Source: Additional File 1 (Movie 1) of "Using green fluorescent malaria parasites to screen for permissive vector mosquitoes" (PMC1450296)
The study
The authors infect Anopheles mosquitoes with the rodent malaria parasite Plasmodium berghei, engineered to express green fluorescent protein (GFP), and use the fluorescence to look for parasites in living mosquitoes and dissected organs and to film how sporozoites behave there.

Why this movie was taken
It is part of the description of sporozoites in the haemolymph (the mosquito's circulating body fluid). An infected, living Anopheles stephensi is immobilised on a glass slide and a region of a wing containing a vein is filmed by fluorescence microscopy. Single greyscale panel. The related figure, which refers to this movie, uses 488 nm excitation, which shows GFP-expressing sporozoites and also auto-fluorescent mosquito tissue; the movie's own channel is not stated separately. The parasite strain (NK65 or ANKA) and day after infection are not given for this movie. 5 frames per second, 8 s in total (about 40 distinct frames; the file repeats frames). No scale bar or printed clock.

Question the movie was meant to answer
How do sporozoites in the haemolymph of a wing vein behave over a few seconds; do they change position, and if so, how?

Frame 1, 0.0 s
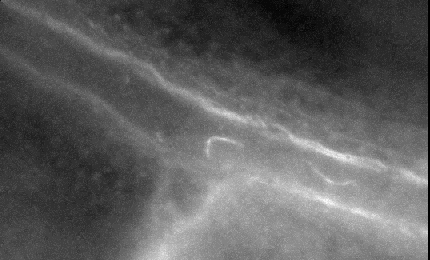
The wing vein of this living Anopheles stephensi is a cuticle-walled tube carrying haemolymph, and it has become a compartment through which Plasmodium berghei sporozoites can disperse. Sporozoites form in oocysts on the midgut wall, enter the open circulation and are carried round the body; those that meet the salivary glands can invade them and later be injected into a host. Each is a slender, crescent-shaped cell about 10–15 µm long, stiffened by microtubules under its pellicle. A membrane-anchored actin–myosin motor, coupled to surface adhesins such as TRAP, can bend the cell or drive gliding when it grips a substrate. The movie asks whether sporozoites here drift with the haemolymph, flex in place or travel actively.

Two sporozoites, presumably showing GFP, lie in the lumen between the vein's walls, which are probably visible through cuticle autofluorescence. One, beside the junction with a side branch, is bent sharply into a hook with one arm shorter than the other; the second, farther along the main vein and near mid-lumen, is a shallower curve. A faint, blurred patch in the main vein on the other side of the junction may be a third parasite lying out of focus. The hook is tighter than the usual crescent, suggesting active flexing, though a tilted cell would also look foreshortened. A single frame cannot show whether any of them is attached, flowing or moving itself.

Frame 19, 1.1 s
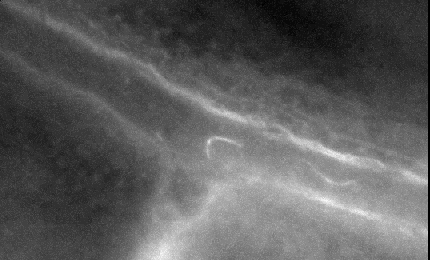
Haemolymph flow carries a third sporozoite down the main vein, past the two resident cells and into the side branch. It is an out-of-focus blur upstream at 0.0 and 0.2 s, a slender streak reaching the hooked cell at 0.4 s, a sharp body extending from the hook's short arm toward the branch at 0.7 s, and a broad glow inside the branch from 0.8 s. It covers five to six body lengths in 0.8 s, about 65–100 µm/s for a 10–15 µm cell. That is far above the 1–3 µm/s typical of gliding elsewhere and close to the 99 µm/s reported for haemolymph entering the wing of Anopheles gambiae (cited in PMC10036482), so passive transport fits. Its blur at both ends suggests a path that rises and falls through the focal plane. The hook did not lengthen: its own outline persists beneath the passing body.

In the branch the parasite seems to slow, since its glow is still near the same place at 1.1 s; this would fit pulsed flow or a slower side channel.

The resident sporozoites are not swept along, so they are probably adhering to the vein lining or lodged out of the main current. The hooked cell's posture is unchanged once the other has gone by.

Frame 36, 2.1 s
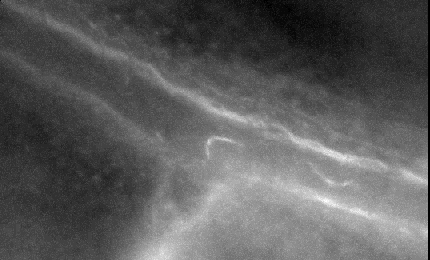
Both resident sporozoites hold their positions and almost all of their shape for this second, so neither is gliding or drifting appreciably. Taking the hooked cell as a typical 10–15 µm sporozoite, gliding at 1–3 µm/s would have moved it by roughly a tenth to a quarter of its length. Its bend instead stays beside the branch junction, and the small changes at its arm tips are no larger than frame-to-frame variation.

The hook therefore looks like a sustained posture, not a brief flex. Attachment at one or more points could hold the cell bent, as could confinement against the vein lining; the frames cannot separate these, or show whether the motor is maintaining tension. No new parasite passes. The blurred glow of the one that entered the side branch lingers there and fades over this second, although at its earlier speed it would have left view within about 0.2 s. The haemolymph has therefore probably slowed in the branch, unless the parasite was held up or sank deeper. In this quieter spell the residents' stillness is a weaker test of adhesion than the earlier passage was.

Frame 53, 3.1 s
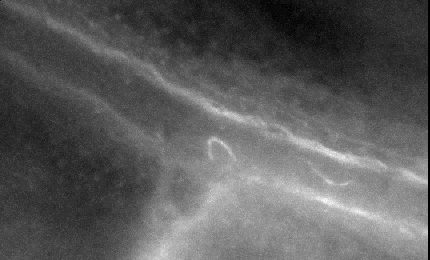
The hooked sporozoite, after holding nearly still until about 2.9 s, folds abruptly: by 3.1 s its long arm has swung some 30° inward toward the short arm, closing the hook into a narrow arch. The bend stays beside the branch junction and the short arm shifts only slightly, so the cell flexes about a nearly fixed point rather than gliding, and it is probably held near the bend or along the short arm. Scaled to a 10–15 µm cell, the free tip moves roughly 3–4 µm in one 0.2 s step, faster than typical gliding.

Its actin–myosin motor could produce such a stroke by pulling on adhesions, or elastic tension in the microtubule-stiffened body could be released when a contact lets go. A local eddy at the junction could also push a free arm. The second sporozoite and the vein walls do not shift, which argues against wing movement or a vein-wide surge. The hook is therefore not the fixed posture it appeared to be earlier.

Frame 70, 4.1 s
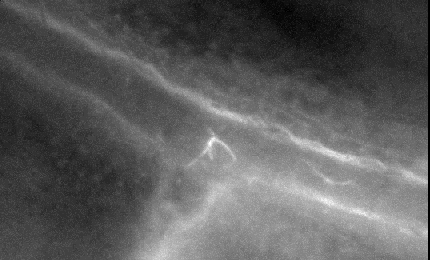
Another sporozoite has probably been carried down the main vein by the haemolymph and has stopped against the hooked cell. At 3.7 s a very faint streak lies in the main vein upstream of the hook, stretched over about two body lengths, while the bend brightens; by 3.9 s, a slender body lies across the bend, with a short end projecting beyond it and a longer arm pointing toward the side branch. Both arms of the hook persist beneath it, and the crossing is brighter, as expected if the GFP signals of two cells add together. Such a smeared approach means transport much faster than gliding. A similar faint streak from the hook into the branch mouth, in a single image at 3.3 s, suggests that another parasite swept by without stopping, though this weak signal is less certain.

The newcomer keeps its place through 4.1 s. It may be snagged on the hooked cell or adhering to the same patch of vein lining; the two could also merely overlap at different depths. The hooked cell is not dislodged, which favours firm anchorage, although the force on it is unknown. Its narrow arch also persists, so the fold near 3.1 s was a lasting change of posture, with no return stroke yet. The other resident stays put.

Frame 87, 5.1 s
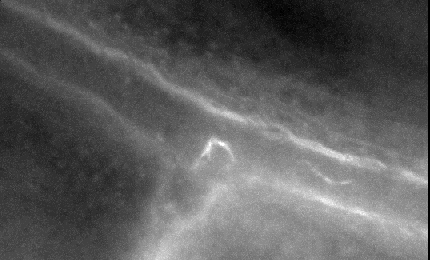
The newly arrived sporozoite is rearranged around the hooked one, so that the two lie almost nested, and a further parasite probably brushes past as this happens. At 4.1 s the newcomer's short end projected past the hook's bend. At 4.3 s the pair is suddenly brighter, with a halo, and a second tail appears beside the newcomer's arm while signal remains at that arm's own tip. The added GFP signal is about one sporozoite's worth and is gone by 4.5 s, so a brief visitor explains it better than a swing of the arm. From 4.5 s the projection is gone and extra signal lies just past the bend along the hook's long arm, as expected if the free end has folded over onto it. The pair then carries the same total signal as before, so it is again two cells, although an exchange of one parasite for another cannot be excluded. A weaker brightening toward the branch at 5.1 s may be another passer-by.

This matching of shapes makes a chance overlap at different depths less likely and favours contact, though it does not prove it. Haemolymph or the visitor could have draped a snagged cell over the anchored one, or the newcomer's motor could have flexed it after adhesion. The other resident barely moves. The pair stays at the junction, with no gliding.

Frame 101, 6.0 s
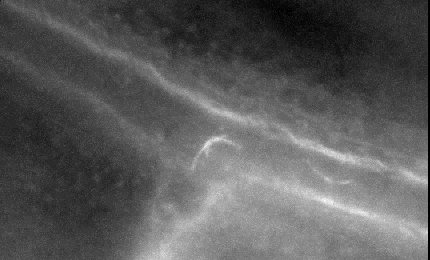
The hooked sporozoite abruptly reopens, giving the return stroke that was missing after its fold near 3.1 s. The pair holds almost still until 5.9 s. Within the next 0.2 s the long arm swings outward by about 30°, its tip moving roughly 3–4 µm on the same body-length scale. The short arm and bend shift by only about 0.5–1 µm, toward the side branch. The cell therefore flexes about a nearly fixed region without gliding, which strengthens the case for anchorage near the bend or along the short arm.

The newcomer changes in the same step: its arm toward the side branch bows into a smoother curve, and a short free end seems to reappear beyond the bend as the bright overlap there thins out. The two cells are therefore probably in contact and mechanically coupled, though they are no longer closely nested.

Release of an adhesion, letting the microtubule-stiffened body spring open, would fit a long pause followed by a fast stroke. Motor-driven bending remains possible. So does an outside push: the vein's autofluorescence dims by about 2% in the same step and stays lower, so a small shift of the wing or a change in the vein's filling may have coincided. The second resident and the walls do not visibly move, which limits how large that disturbance was.

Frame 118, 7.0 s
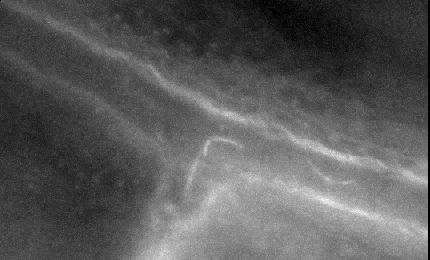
The newcomer is coming free of the hooked sporozoite, and haemolymph is probably drawing it into the side branch. The pair holds still until about 6.6 s. By 6.8 s the newcomer's bowed arm has begun to straighten, and by 7.0 s its body has slid past the bend and stretches toward the branch, near or slightly overlapping the hook's short arm. On the same body-length scale, its leading tip advances about 3–5 µm in the last 0.2 s, some 20 µm/s, too fast for typical gliding.

The haemolymph is moving as this happens. A further parasite, seen as an out-of-focus blur, enters the main vein upstream at 6.6–6.8 s and is closer to the junction at 7.0 s, having covered between one and two body lengths in the last 0.2 s, about 90–130 µm/s. Renewed flow could therefore have pulled the newcomer off. A weak hold, or simple snagging on the anchored cell, would explain roughly three seconds of arrest followed by sudden release. The newcomer's own flexing may have helped, but the frames cannot show this.

The hooked cell holds its place, but its short arm now tilts about 10° more toward the branch, perhaps dragged by the leaving cell or the flow. That it is not carried off strengthens the case for firm attachment. The other resident again stays put.

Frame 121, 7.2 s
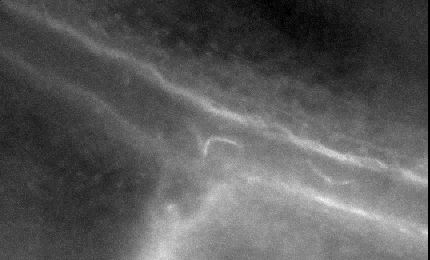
Haemolymph flow carries the released sporozoite into the side branch and, at the same time, delivers another parasite to the junction. The body stretched toward the branch at 7.0 s is now a broad, out-of-focus glow inside the branch, as the first passing parasite became after leaving the junction. It has advanced about one body length in 0.2 s, some 60–85 µm/s, well beyond gliding and faster than it moved while slipping off the hook. Once free, it travels at about the speed of the other drifting parasites.

A faint, blurred streak now slants in from the upstream main vein to the hooked cell's short arm. It is the out-of-focus parasite that was approaching along the vein at 6.8–7.0 s, and it follows the same path as the first. Because it was upstream while the released cell was still leaving, and both are visible now in different places, it cannot be a recoil of that cell.

The hooked sporozoite, uncovered again, keeps its place, with its short arm still tilted toward the branch, and the other resident stays put. The hooked cell thus remains anchored through a neighbour's departure, and sporozoites here may either hold on or be swept past.

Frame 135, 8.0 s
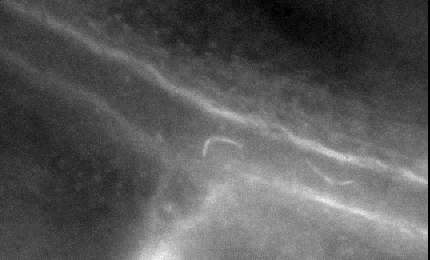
Haemolymph flow carries the new arrival past the anchored sporozoite and into the side branch, repeating the first transit of the movie. The streak upstream of the hooked cell at 7.2 s is replaced at 7.5 s by a slender body stretching from the short arm's tip toward the branch, and by 7.6 s by an out-of-focus glow inside the branch. Over its whole visible approach and passage it averages about 65–95 µm/s, matching the first passer, so flow rather than gliding explains it. Unlike the newcomer that had been caught, this parasite does not stop, so arrest at the hook is not inevitable. From 7.8 s the glow in the branch stays near one place and fades, much as the first parasite's did, which suggests that drifting cells slow there or sink out of focus.

The hooked cell stays open and in place, ending about 10° wider than it began because its short arm remains tilted toward the branch. The second resident also holds. Over these 8 s, then, some sporozoites are swept past, one is caught temporarily, and the hooked cell flexes without travelling, probably because it adheres to the vein lining. Whether its motor drives that flexing remains unresolved.

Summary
The wing vein works as a haemolymph channel in which *Plasmodium berghei* sporozoites can be carried along or held. Two sporozoites stay in place for all 8 s: a hooked cell beside the branch junction and a shallower one farther along the main vein. From 0.0 to 0.8 s a third parasite travels down the main vein, past the hook and into the side branch, at about 65–100 µm/s for a 10–15 µm cell. The hooked cell barely changes until about 2.9 s, then folds its long arm inward by 3.1 s. At 3.7–3.9 s another sporozoite arrives from upstream and stops across its bend; from 4.5 s the two lie almost nested. Brief extra signals at 3.3, 4.3 and 5.1 s suggest further parasites brushing past, most convincingly at 4.3 s. The hooked cell reopens within 0.2 s of 5.9 s. The newcomer slides off at 6.8–7.0 s and is in the branch at 7.2 s, followed by another parasite that comes down the vein from 6.6 s and enters the branch by 7.6 s. Adhesion of the hooked cell to the vein lining and passive transport of the others fit best, but attachment itself is not visible.

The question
The movie answers this largely. Sporozoites do change position, but the clear displacements are drifts along one route, main vein to side branch, at speeds tens of times gliding and close to the 99 µm/s reported for haemolymph entering the *Anopheles gambiae* wing (cited in PMC10036482). One parasite is also arrested for about three seconds (3.9–6.8 s) and then drifts on. The hooked resident flexes without travelling, folding at 2.9–3.1 s and reopening at 5.9–6.1 s; the other resident stays put. No gliding is seen. Haemolymph sporozoites in vitro can wave, attached at one end while the body moves (PMC8557484), and the hook's flexing could be related. The movie cannot show whether the flexing is motor-driven, because the fluid itself is not labelled, there is no scale bar, and 8 s is short for slow gliding.

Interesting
1. The hooked cell switches quickly between open and folded postures, with long pauses. This could be adhesions gripping and releasing a stiff, elastic body. The switching is clear; its cause is uncertain, and a slight vein-wide dimming coincides with the reopening. Faster imaging with tracer beads, with and without cytochalasin D or with TRAP-deficient sporozoites, would help separate motor from flow.

2. Arrest seems to depend on more than the hook's posture. The one long arrest begins while the hook is folded, but the brief signals at 3.3, 4.3 and 5.1 s suggest that others pass the folded cell without staying. The release comes as another parasite is being carried in, so renewed flow may have freed it. Confidence is low with so few cells. Longer recordings could score posture and flow against arrest, and two-colour parasites could confirm contact.

3. All three clearly tracked drifting parasites enter the side branch, while both residents stay in the main vein. The drifters' glow lingers in the branch for up to about a second, so flow there may be slower or pulsed. Confidence is high for the shared route and low for the slowing, because the cells are out of focus. Bead velocimetry and mapping of sporozoite positions across many junctions would test this.

